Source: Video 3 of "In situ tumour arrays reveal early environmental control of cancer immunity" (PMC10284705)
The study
The authors follow many small tumours in mice and ask how T cells enter and attack them. To detect attack, they made mouse pancreatic cancer cells (KPP) carrying a calcium sensor, and tested the sensor in culture first.

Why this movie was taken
It is the control condition of that culture test. KPP cells expressing human HER2 and cytosolic GCaMP6 (green, brighter when calcium rises) were grown for 5 days in collagen as organoids. Cytotoxic mouse T cells (magenta; OT-I cells with a far-red dye according to the methods) were added 2 h before imaging. Propidium iodide (red) in the medium enters cells whose membrane is damaged. No anti-HER2/anti-CD3 bispecific antibody, which would make T cells recognise the tumour cells, was added; this is inferred from the linked figure panel, not stated in the caption. Single panel, spinning-disk confocal, 121 frames, about 3 min apart, for 6 h (printed clock h:min:s). Scale bar 50 µm.

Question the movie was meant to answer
Without the antibody, how do tumour cell calcium and propidium iodide signals behave over time with T cells present?

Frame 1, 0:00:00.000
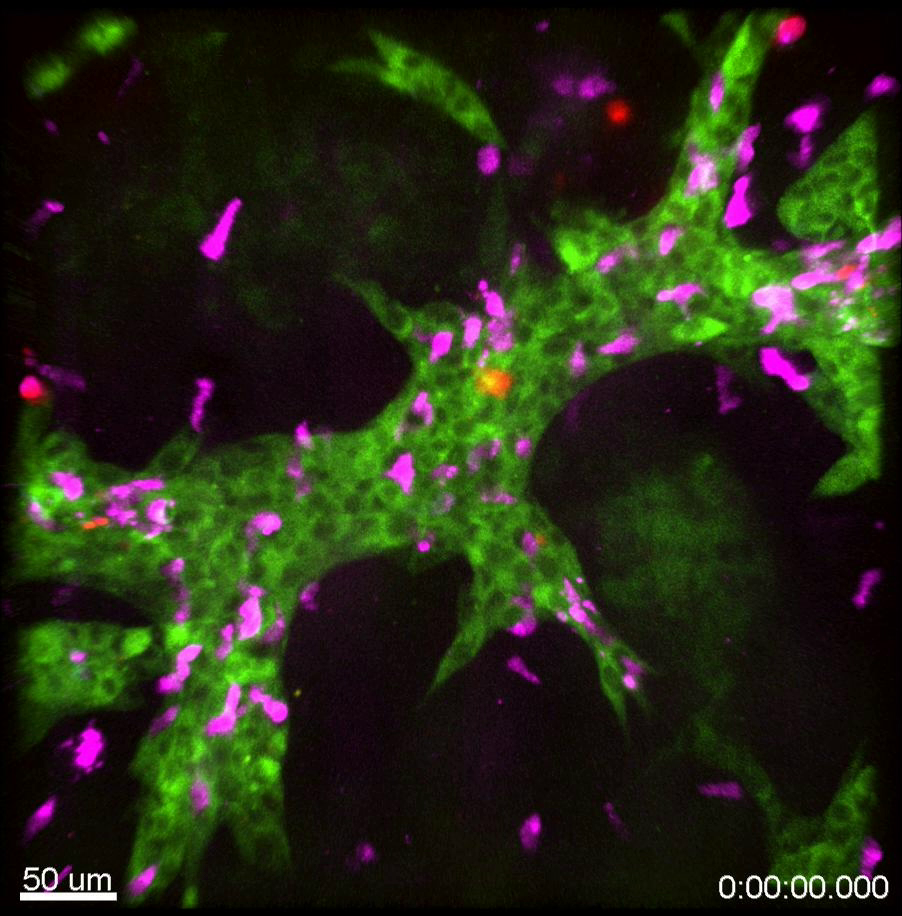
The tumour cells have built a branched organoid in collagen: thick, cohesive cords that taper into pointed, probably invasive, tips. Cytosolic GCaMP6 fills each cell around a darker nucleus, so it shows both tissue shape and free calcium. OT-I T cells normally kill by recognising an ovalbumin peptide on MHC class I, forming a synapse and releasing perforin and granzymes. Perforin pores let calcium flood in, which should brighten GCaMP6, and if the membrane is not repaired, propidium iodide enters and binds nucleic acids. A bispecific antibody would bypass peptide recognition by bridging HER2 to CD3. Here it is inferred to be absent, so the movie probes whether T cell contact alone raises calcium or kills.

After two hours together, T cells have already reached the tumour. Many lie on or within the cords, clustering at some branches, while others remain in the collagen; their elongated shapes suggest crawling. Yet GCaMP6 is mostly moderate and even, with only scattered brighter cells, which could be spontaneous calcium activity or uneven sensor expression. Propidium iodide marks only a few cells, including one within the central cord and rounded ones outside it. These were damaged before imaging began, so they are the baseline; a single frame cannot say what killed them.

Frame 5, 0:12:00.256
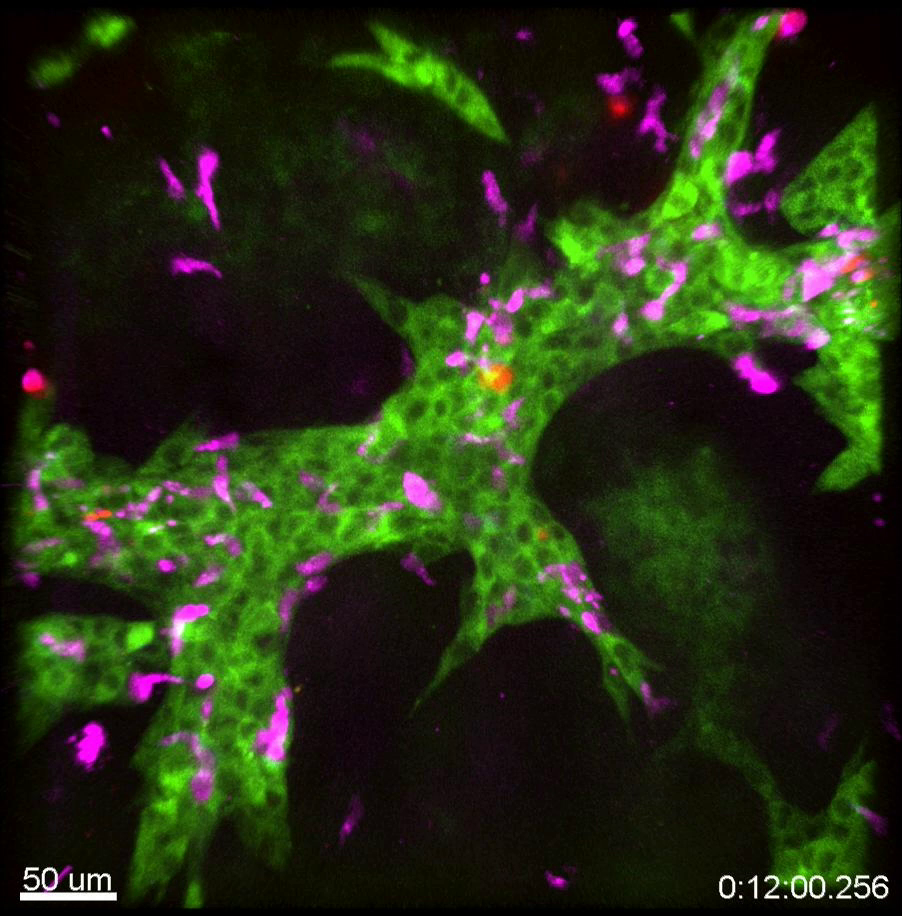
The T cells are patrolling the organoid, mostly without stopping: nearly all change shape and position within each 3-minute step, while the tumour cords keep their form. This is probably fast amoeboid crawling, driven by actin at the front and myosin contraction at the rear, with no strong antigen signal to hold the cells in place. A few pause, such as the rounded T cell at the tip of the isolated tumour spindle, which stayed about 9 minutes and then elongated and left. A clump in the collagen hardly moves.

Single tumour cells or small clusters brighten briefly in GCaMP6 at several sites in every frame, so the organoid is flickering actively. One beside a T cell in the separate lobe flares at about 9 minutes and is dim again by 12. Such flares are real calcium changes, whereas steadily bright cells may simply express more sensor. Spontaneous release from internal stores, or disturbance as the culture settles, could explain them. Brief perforin hits cannot be excluded: in other melanoma co-cultures their calcium signals lasted a median of 30 seconds and were usually survived [PMC8410835], so most would fall between these frames. No new propidium iodide-positive tumour cell is evident.

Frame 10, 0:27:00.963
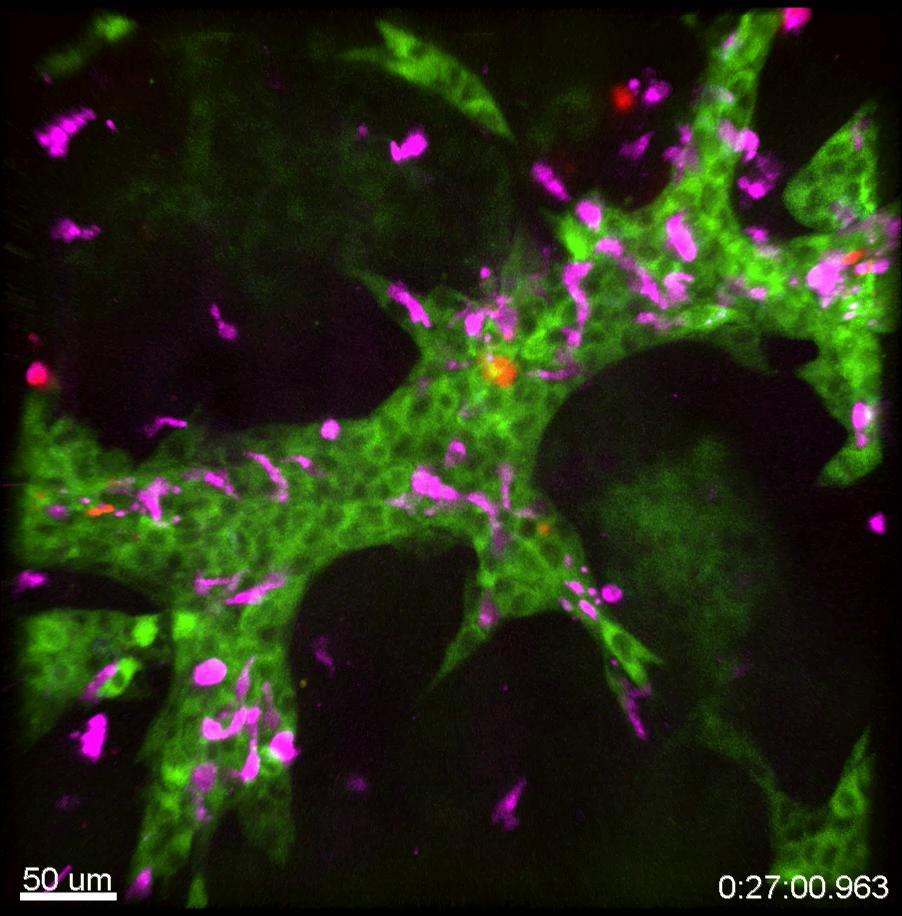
The T cells keep scanning the tumour without committing to it: most still change shape and place between frames, while the cords keep their form. A few linger, including a small group beside the long-standing propidium iodide-positive cell in the central cord, and a large rounded T cell in a lower branch stays put for the last several minutes. Rounding could mean a pause, a firmer contact or approaching division.

Tumour calcium continues to flicker cell by cell. One cell in the isolated spindle brightens in GCaMP6 at about 21 minutes with no visible T cell touching it, then dims within 3 minutes. This favours spontaneous signalling for at least some flares, although a T cell outside the focal plane cannot be ruled out. Now a cell in the separate lobe is bright beside a T cell, so contact and calcium sometimes coincide, perhaps by chance. The marked dead cells persist, and no tumour cell clearly gains propidium iodide, so these flares have not led to detectable membrane rupture so far.

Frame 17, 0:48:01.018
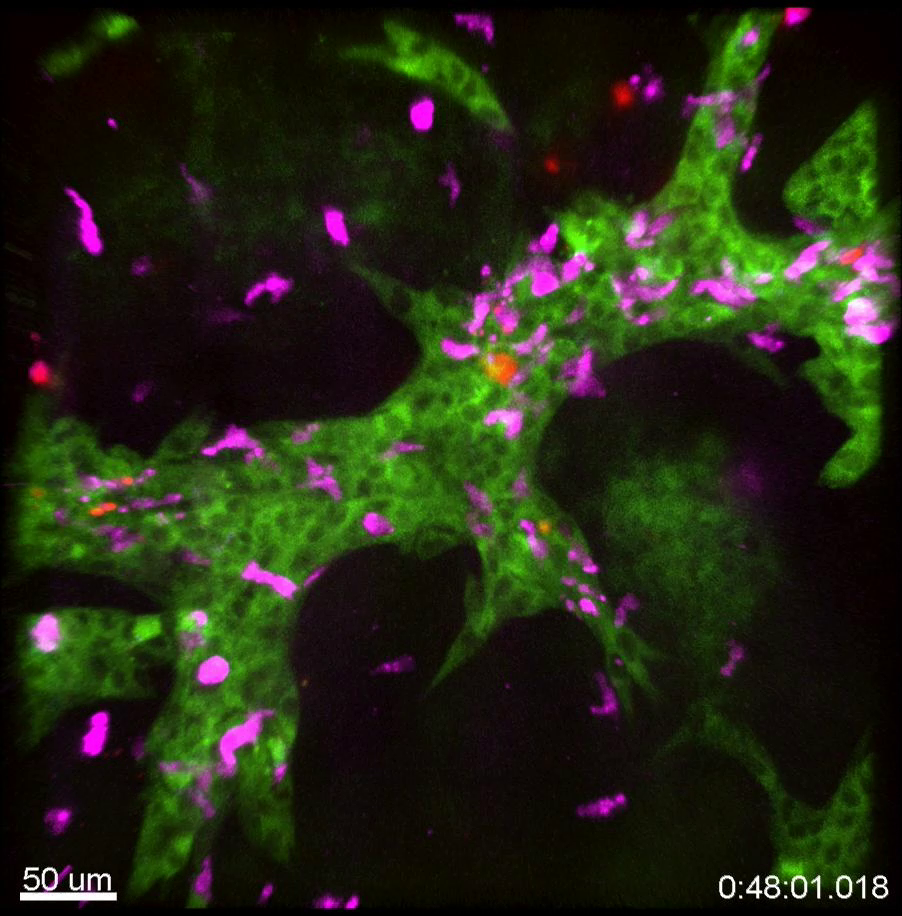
A patch of neighbouring tumour cells fires calcium together in the upper right arm of the organoid, the first clearly multicellular event. The patch, about 45 µm across, is near baseline at 36 minutes, intensely bright in GCaMP6 at 42, and near baseline again by 45. Three minutes earlier a small wedge of tumour, at the arm's upper edge and touched by a T cell, brightened and reset in the same way. One cell may have triggered its neighbours through gap junctions or released ATP. T cells crowd this arm and may have provoked it by pushing or injuring a cell, but they are equally dense there before and after without a similar response. No cell in the patch visibly takes up propidium iodide by 48 minutes, so calcium was restored without detectable membrane rupture. Elsewhere single-cell flares have become rarer than in the first half hour, which fits a culture settling down.

The propidium iodide-positive body in the collagen near this arm, faintly seen earlier, stays distinct. It shows no GCaMP6, so it could be a dying T cell or debris. Most T cells keep crawling, though the large rounded one in the lower branch stays put throughout.

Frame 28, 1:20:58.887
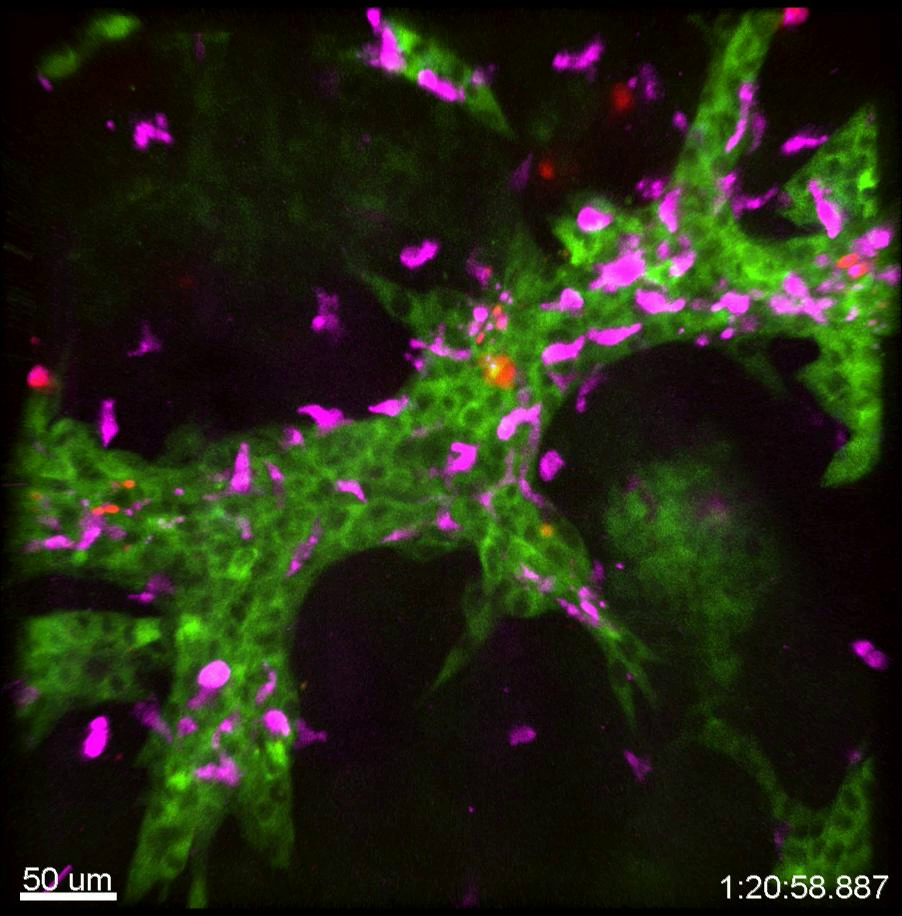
The tumour keeps firing brief calcium signals while T cells continue to search it without evident killing. The largest is shared: at 0:54 GCaMP6 rises modestly, about 1.6-fold, along the whole upward branch, over roughly 110 µm, and is back near baseline by 0:57. T cells are scattered along that branch before and after, so contact alone does not explain it; a spreading signal between tumour cells is likelier. Single cells in the crowded right arm brighten at about 0:54 to 1:00, a cell or two at the base of the lower left branch at 1:06, where it fades within 3 minutes, and a strip along the downward spur at 1:18. At 1:09 a strong flare lies against T cells in the right arm and is gone by 1:15. Some flares therefore coincide with contact, but many contacted cells stay at baseline, as expected if recognition is weak or absent.

T cells move onto the isolated spindle by 1:21, with no lasting calcium rise, and others stretch into thin threads, probably squeezing between tumour cells.

The small group lingering by the central dead cell now looks more like dying T cells: small, rounded, immobile dye-positive bodies mixed with propidium iodide spots. No tumour cell clearly becomes newly propidium iodide-positive.

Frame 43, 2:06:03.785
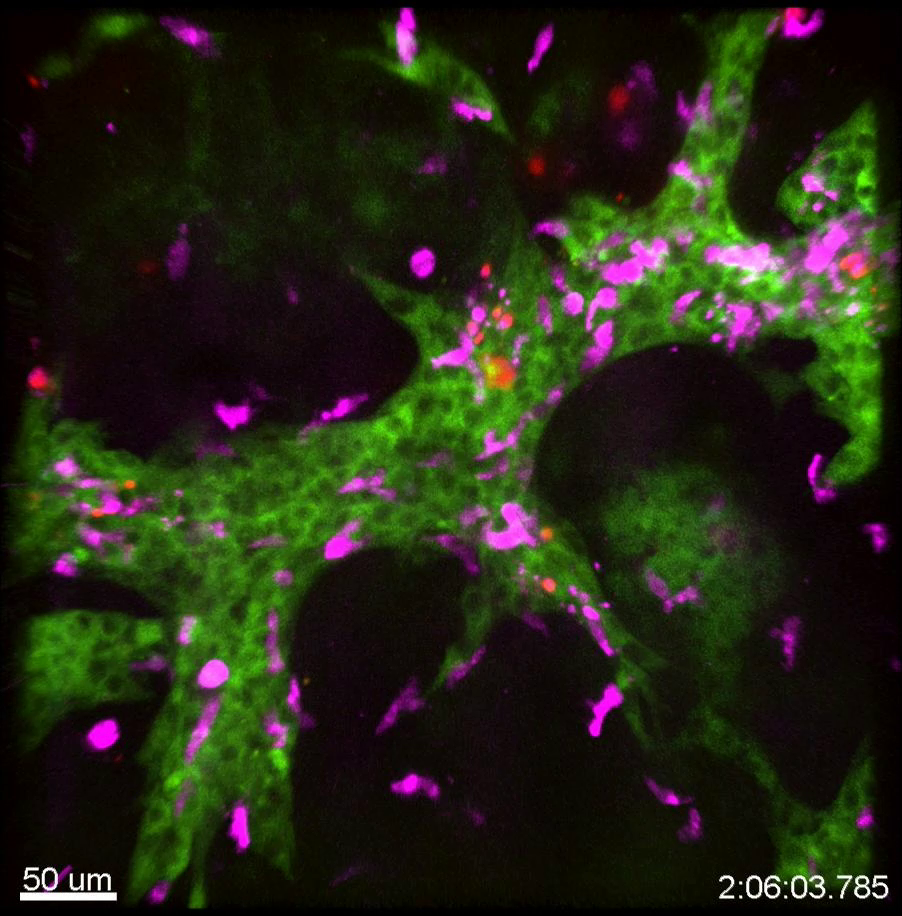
Tumour calcium still flares in small groups of cells without lasting damage, and only some flares have a T cell partner. At 1:30 the tip of the right arm's downward spur brightens strongly in GCaMP6 with no T cell visibly touching it and is at baseline by 1:33, favouring intrinsic signalling. At 1:33 a cell cupped by T cells in the right arm flares, and at 1:39 the isolated spindle brightens along its length while a T cell lies on it. Tumour cells at the root of the lower central branch fire at 1:54, and a patch about 45 µm across fires at 2:03 in the faint, deeper tissue above the left cord, where tumour was otherwise barely visible. Each resets within one step. One cell in the crowded arm is bright in several frames, yet takes up no propidium iodide.

Most T cells keep moving. Others stop and round up, including one in the collagen that stays put from 1:30 without tumour contact, so rounding need not mean a killing synapse. The long-stationary T cell in the lower branch has not divided.

Death does increase slightly. Propidium iodide spots become more distinct above the central dead cell, and a new one appears in the lower central branch by 1:51, among small dye-positive bodies. These are probably dying T cells, though a tumour cell cannot be excluded.

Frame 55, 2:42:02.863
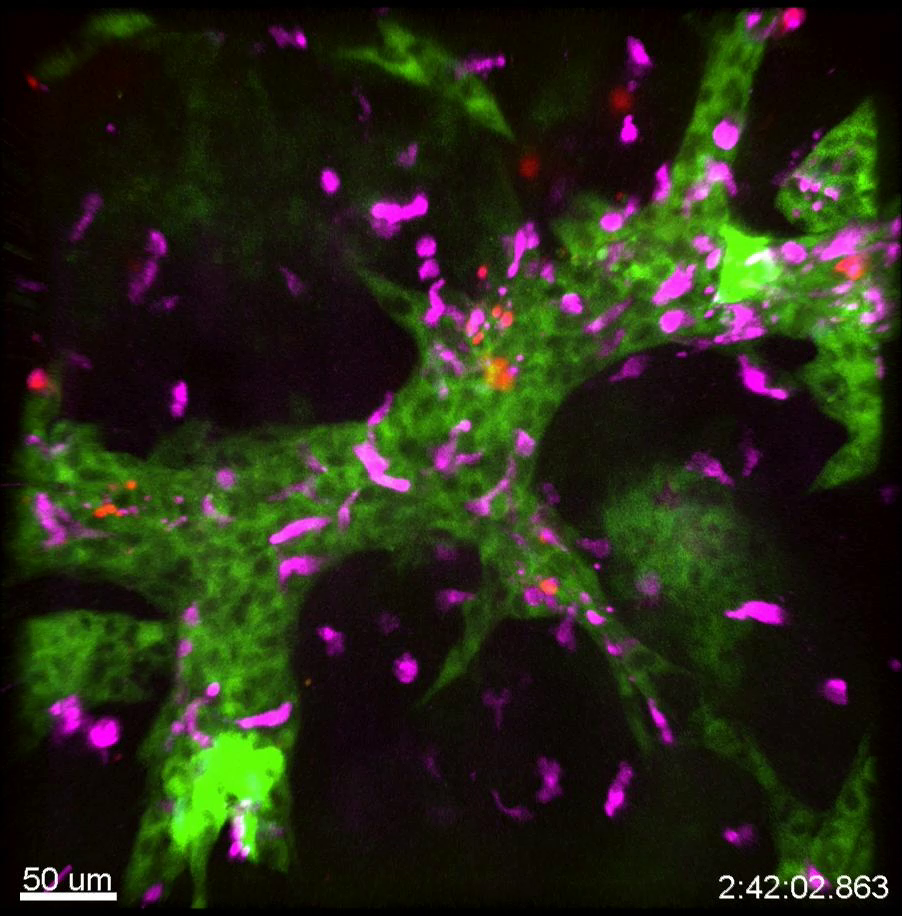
The tumour now produces its largest calcium events so far, in two places in the same frame. Neighbouring cells in the lower left branch, a patch about 60 µm across, and a smaller patch in the crowded upper right arm sit near baseline at 2:39 and are intensely bright in GCaMP6 at 2:42. The cords between them stay at baseline, so one wave crossing the organoid is unlikely; more probably each spread locally through gap junctions or ATP. Smaller events came first: the lower end of the separate lobe, about 40 µm across, fired at 2:15 with a T cell against its rim and reset by 2:18, and one or two cells at the edge of the lower branch flared at 2:18. T cells touch both large patches, but one lay at the lower site for much of this interval without such a response. Neither patch shows propidium iodide yet, although uptake could lag.

The rounded T cell in the collagen above the central cord elongates at 2:09 and becomes two adjoining bodies at 2:12, still paired at 2:42, so it almost certainly divided. Its rounding was then mitotic, without tumour contact. The long-stationary T cell in the lower branch loses its round shape by 2:12; a small still body and an elongated neighbour remain there, so division or departure is unresolved.

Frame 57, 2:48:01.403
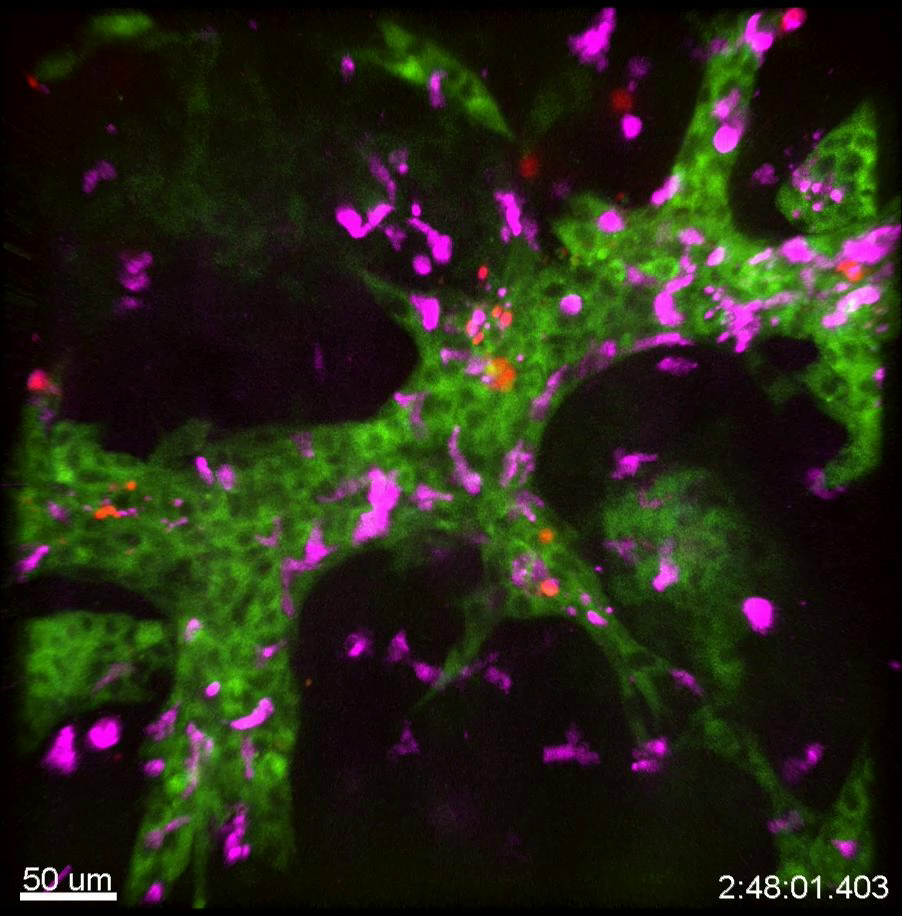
The tumour cells clear the calcium from both large events within one 3-minute step. By 2:45 GCaMP6 is near baseline across the lower left branch and the upper right arm, with only a few individual cells in the lower branch still bright, and these are fainter or fewer by 2:48. Pumps that return calcium to the ER or export it (SERCA, PMCA) probably do this. The recovered cells keep baseline cytosolic GCaMP6 around dark nuclei, so they did not simply leak the sensor, and neither patch shows propidium iodide 6 minutes after its peak. Together this argues for signalling, or quickly repaired injury, rather than lysis.

T cells crawl through the recovered lower branch without gathering there or setting off another broad response, so contact alone is not sufficient. One T cell in the collagen right of the organoid rounds up by 2:45 and stays round without visible tumour contact. The upper propidium iodide spot in the lower central branch becomes more distinct, but its cell type is unclear.

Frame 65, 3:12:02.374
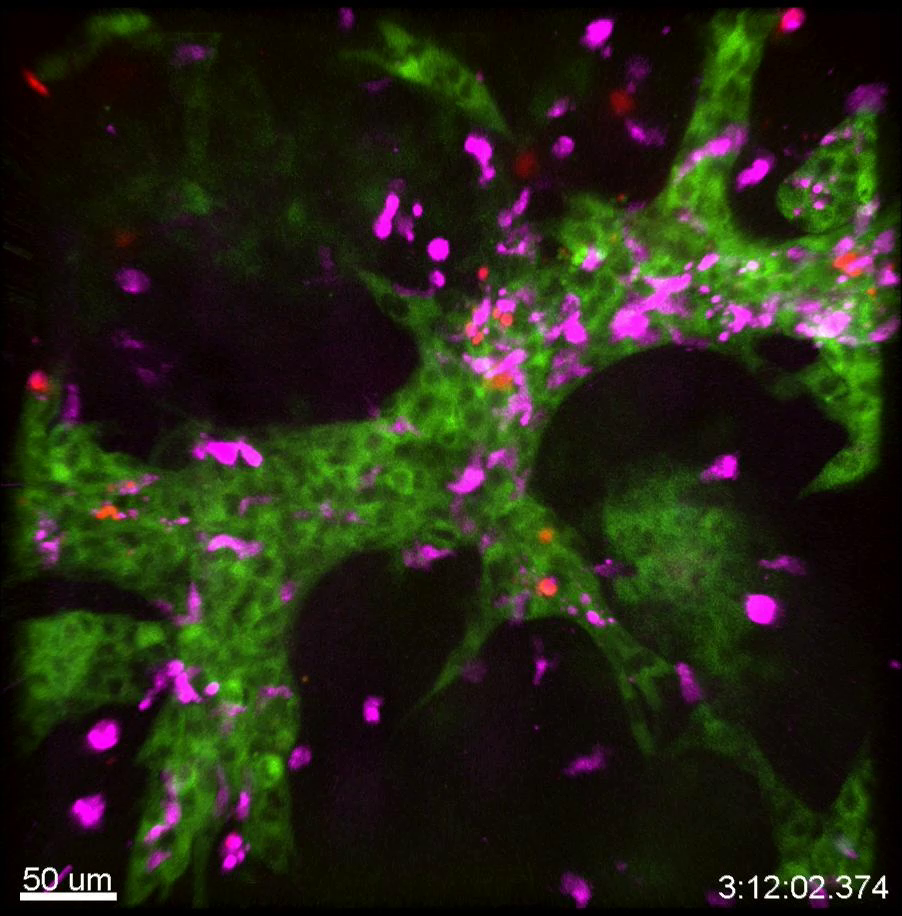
The T cells now crowd one part of the tumour without provoking a matching calcium response. From about 3:00 more of them stretch through the cord linking the upper right arm to the centre, and by 3:09 to 3:12 several lie across or beside the old propidium iodide-positive cell. Their shapes and places still change between frames, so this looks like converging traffic rather than stable synapses. They may follow tracks between tumour cells, or signals from dead cells or other T cells. Tumour cells beneath them mostly keep baseline GCaMP6, with only isolated bright cells there and in the lower left branch.

Thirty minutes after the large flares, both patches remain intact without clear new propidium iodide uptake, which makes delayed lysis less likely.

The rounded T cell in the collagen right of the organoid has barely moved and has not divided. On the opposite side another T cell is round and still from about 2:51 and begins to elongate at 3:12, perhaps in mitosis. The faint propidium iodide-positive body beside it is already there at 2:51 and lacks visible GCaMP6, so it may be an out-of-focus dead T cell or debris. Near the far corner, a thin propidium iodide-positive body brightens by 3:09.

